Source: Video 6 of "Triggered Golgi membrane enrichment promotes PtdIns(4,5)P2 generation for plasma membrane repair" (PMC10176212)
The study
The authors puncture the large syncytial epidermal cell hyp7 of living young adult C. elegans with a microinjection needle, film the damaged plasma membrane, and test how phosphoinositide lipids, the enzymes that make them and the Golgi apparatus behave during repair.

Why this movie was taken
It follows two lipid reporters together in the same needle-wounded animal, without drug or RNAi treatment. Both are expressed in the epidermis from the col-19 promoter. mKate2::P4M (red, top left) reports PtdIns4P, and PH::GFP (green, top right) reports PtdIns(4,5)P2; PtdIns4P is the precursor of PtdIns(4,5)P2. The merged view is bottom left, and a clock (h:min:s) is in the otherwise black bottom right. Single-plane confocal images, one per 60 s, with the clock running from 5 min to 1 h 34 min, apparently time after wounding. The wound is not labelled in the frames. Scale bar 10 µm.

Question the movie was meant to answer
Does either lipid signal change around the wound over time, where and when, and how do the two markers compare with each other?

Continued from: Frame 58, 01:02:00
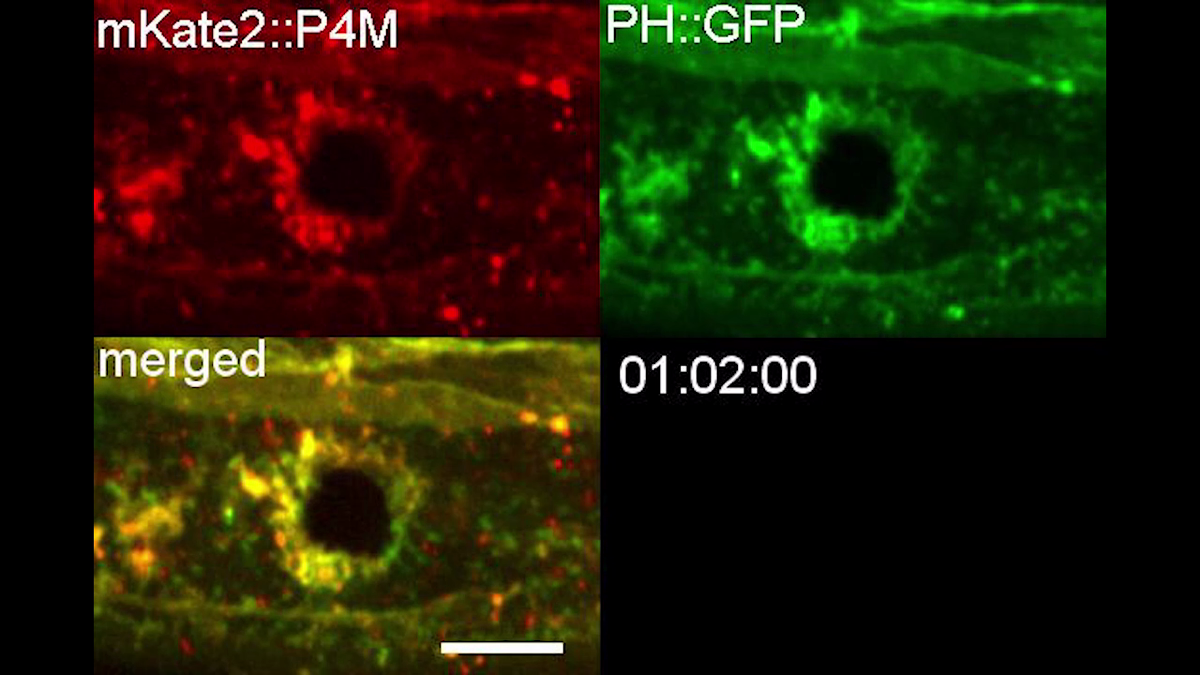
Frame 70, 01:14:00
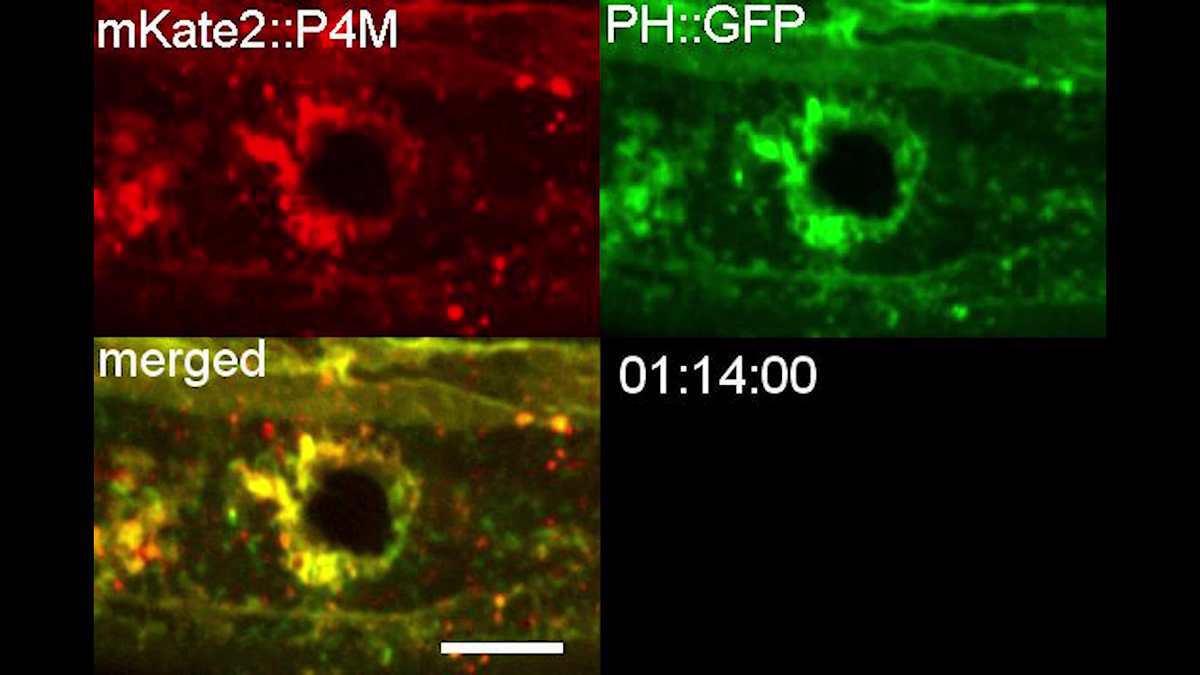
Hyp7 consolidates the link between the tapered two-lipid body and its wound collar. The junction thickens early in this interval, and by about 66 min it is as bright as the flank itself in both channels; by 74 min P4M and PH::GFP form a broad, continuous bridge to the edge. This strengthens the case for the body as a membrane donor, but its outer end remains in place, so it has not simply emptied. A single plane also cannot tell fusion from close contact.

The lower-corner loops blend into a denser mass carrying both lipids, although some of this smoothness comes from signal reaching the top of the display range. P4M also fills in along the upper edge. PtdIns4P thus keeps building where PtdIns(4,5)P2 is high, favouring continued supply or membrane packing over one-way conversion. The opposite rim stays richer in PtdIns(4,5)P2, with small loops that may be folded membrane.

Far from the wound, the branching cluster breaks into a wider group of puncta carrying both lipids. The flank edge bulges slightly inward on either side of the bridge, but the hole is scarcely smaller, so the narrowing I suggested at 62 min has not clearly continued.

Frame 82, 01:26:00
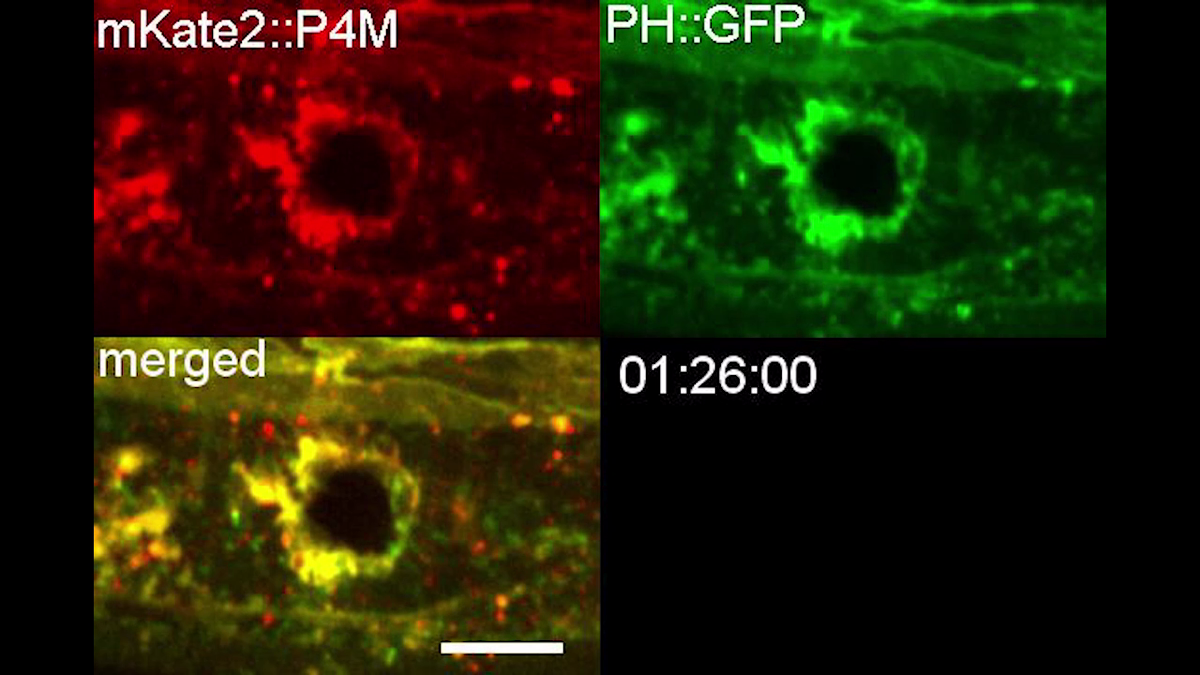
Hyp7 is still adding both PtdIns4P and PtdIns(4,5)P2 to its wound collar, chiefly along the lower edge, where the dense corner extends toward the opposite side, and around the upper cluster. Both lipids were already closely matched around most of the rim and remain so; it is their amount rather than their overlap that changes. Conversion with continued PtdIns4P supply would produce this, but so would tighter packing of membranes that carry either lipid. The lower-corner mass looks smoother, partly because its signal is near the top of the display range. The opposite rim keeps its PtdIns(4,5)P2-rich loops, with P4M still weaker there, so the collar remains lopsided.

The bridge from the tapered body persists without the body emptying, which suggests a stable attachment or close contact rather than rapid delivery.

Far from the wound, the scattered puncta regroup by about 80 min into fewer, larger masses where the two reporters overlap more. Clustering or fusion could explain this, and it shows that lipid convergence is not unique to the wound edge. The hole stays about the same size, so collar maturation still has not produced visible closure.

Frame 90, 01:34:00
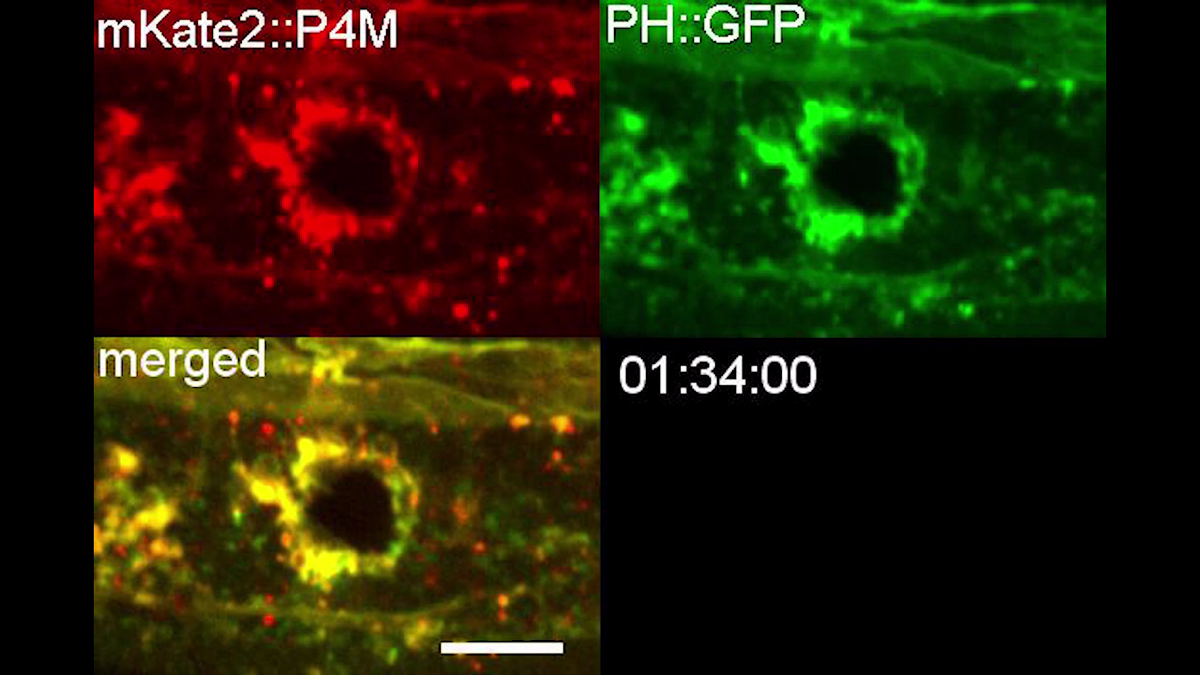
Hyp7 ends the recording with its two-lipid collar largely stable, while the opposite rim, long the weakest in PtdIns4P, begins to catch up. The PtdIns(4,5)P2-lined loops there fill in and become more beaded, and P4M puncta appear more clearly along the rim's upper part, just outside the strongest PH::GFP. PtdIns4P arriving or being made where PtdIns(4,5)P2 is already established argues against a single wave of conversion, although folded membrane packing together could also contribute.

The tapered body remains broadly joined to the flank without emptying. Away from the wound, near the line bounding this thin band of epidermis, a cluster carrying both reporters has become clear by about 90 min and persists, perhaps by clustering or by vesicles entering the focal plane.

The hole is less than a tenth smaller in area than at 29 min. Over the movie, PtdIns4P-positive structures flanked the wound before PtdIns(4,5)P2 built up, and both then rose into an overlapping, lopsided collar. That order fits precursor supply and local conversion, but does not prove it or show that the membrane has resealed.

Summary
Hyp7 is a syncytium, so a puncture exposes a large shared cytoplasm. In other cells, PIP5 kinases convert PtdIns4P to PtdIns(4,5)P2, which recruits actin regulators and exocytic machinery. At 5 min, P4M puncta flanked a probable wound 7–8 µm across in a broken ring, while PH::GFP was weak there. From about 15 min, PtdIns(4,5)P2 outlined a membrane lacework on one flank and was strongest at the lower corner by 21–33 min. P4M thinned early on the opposite side, but on the flank it persisted and, from about 18 min, rose too, more slowly than PH::GFP. From 34 min both lipids climbed together into an overlapping, lopsided collar that kept gaining to the end. From about 58–66 min a nearby body carrying both lipids joined the flank, at least by contact. By 94 min the opposite rim had gained P4M. The reporter-free area shrank by less than a tenth after 29 min, so the lipids reorganised without visible closure. Resealing could have occurred unseen, because neither reporter measures membrane integrity.

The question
The movie answers this partly. Both lipid signals change around the wound: PtdIns4P-positive structures are there first (5 min), PtdIns(4,5)P2 accumulates from about 15–17 min and is clear by 33 min, and the two overlap strongly from then on. Both are richest on one flank and at the lower corner; the opposite rim stays relatively richer in PtdIns(4,5)P2. PtdIns4P is not visibly used up as PtdIns(4,5)P2 rises, which fits continued precursor supply with local conversion but does not prove it. In another wounded animal of the study, the PIP5 kinase GFP::PPK-1 gathers around the hole over a similar period, so a suitable enzyme can be present. There is no pre-wound frame, but P4M puncta are several times denser around this wound than around arbitrary points in an unwounded animal, so early PtdIns4P recruitment is likely. One animal, one focal plane and early focus change limit timing and amounts, late signal partly saturates the display, and membrane crowding could raise both signals.

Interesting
1. A body carrying both lipids points at the flank by 31–33 min and is bridged to it by about 66 min, without emptying. It could be a membrane reservoir or a tethered organelle. A second animal in the study forms similar swollen bodies that taper toward the wound, so this is probably not a one-off. I am fairly sure of the contact but not of continuity. Fast z-stacks with a Golgi marker, photobleaching of the body, or correlative electron microscopy would test this.

2. One small compartment near that body loses most of its P4M between 21 and 23 min but keeps its PH::GFP in place. It might convert its PtdIns4P, shed it, or separate from an overlapping P4M vesicle. The loss is clear; its cause is not. Faster z-stacks, with and without PIP5 kinase, would separate these.

3. Clusters carrying both lipids also grow far from the wound, from about 40 min. Injury may reorganise membrane traffic across the syncytium, or long imaging may stress it. The growth is clear; its cause is uncertain, and the study's unwounded movies last only about five to ten minutes. Unwounded animals imaged for as long, and clusters measured against distance from the wound, would separate these.

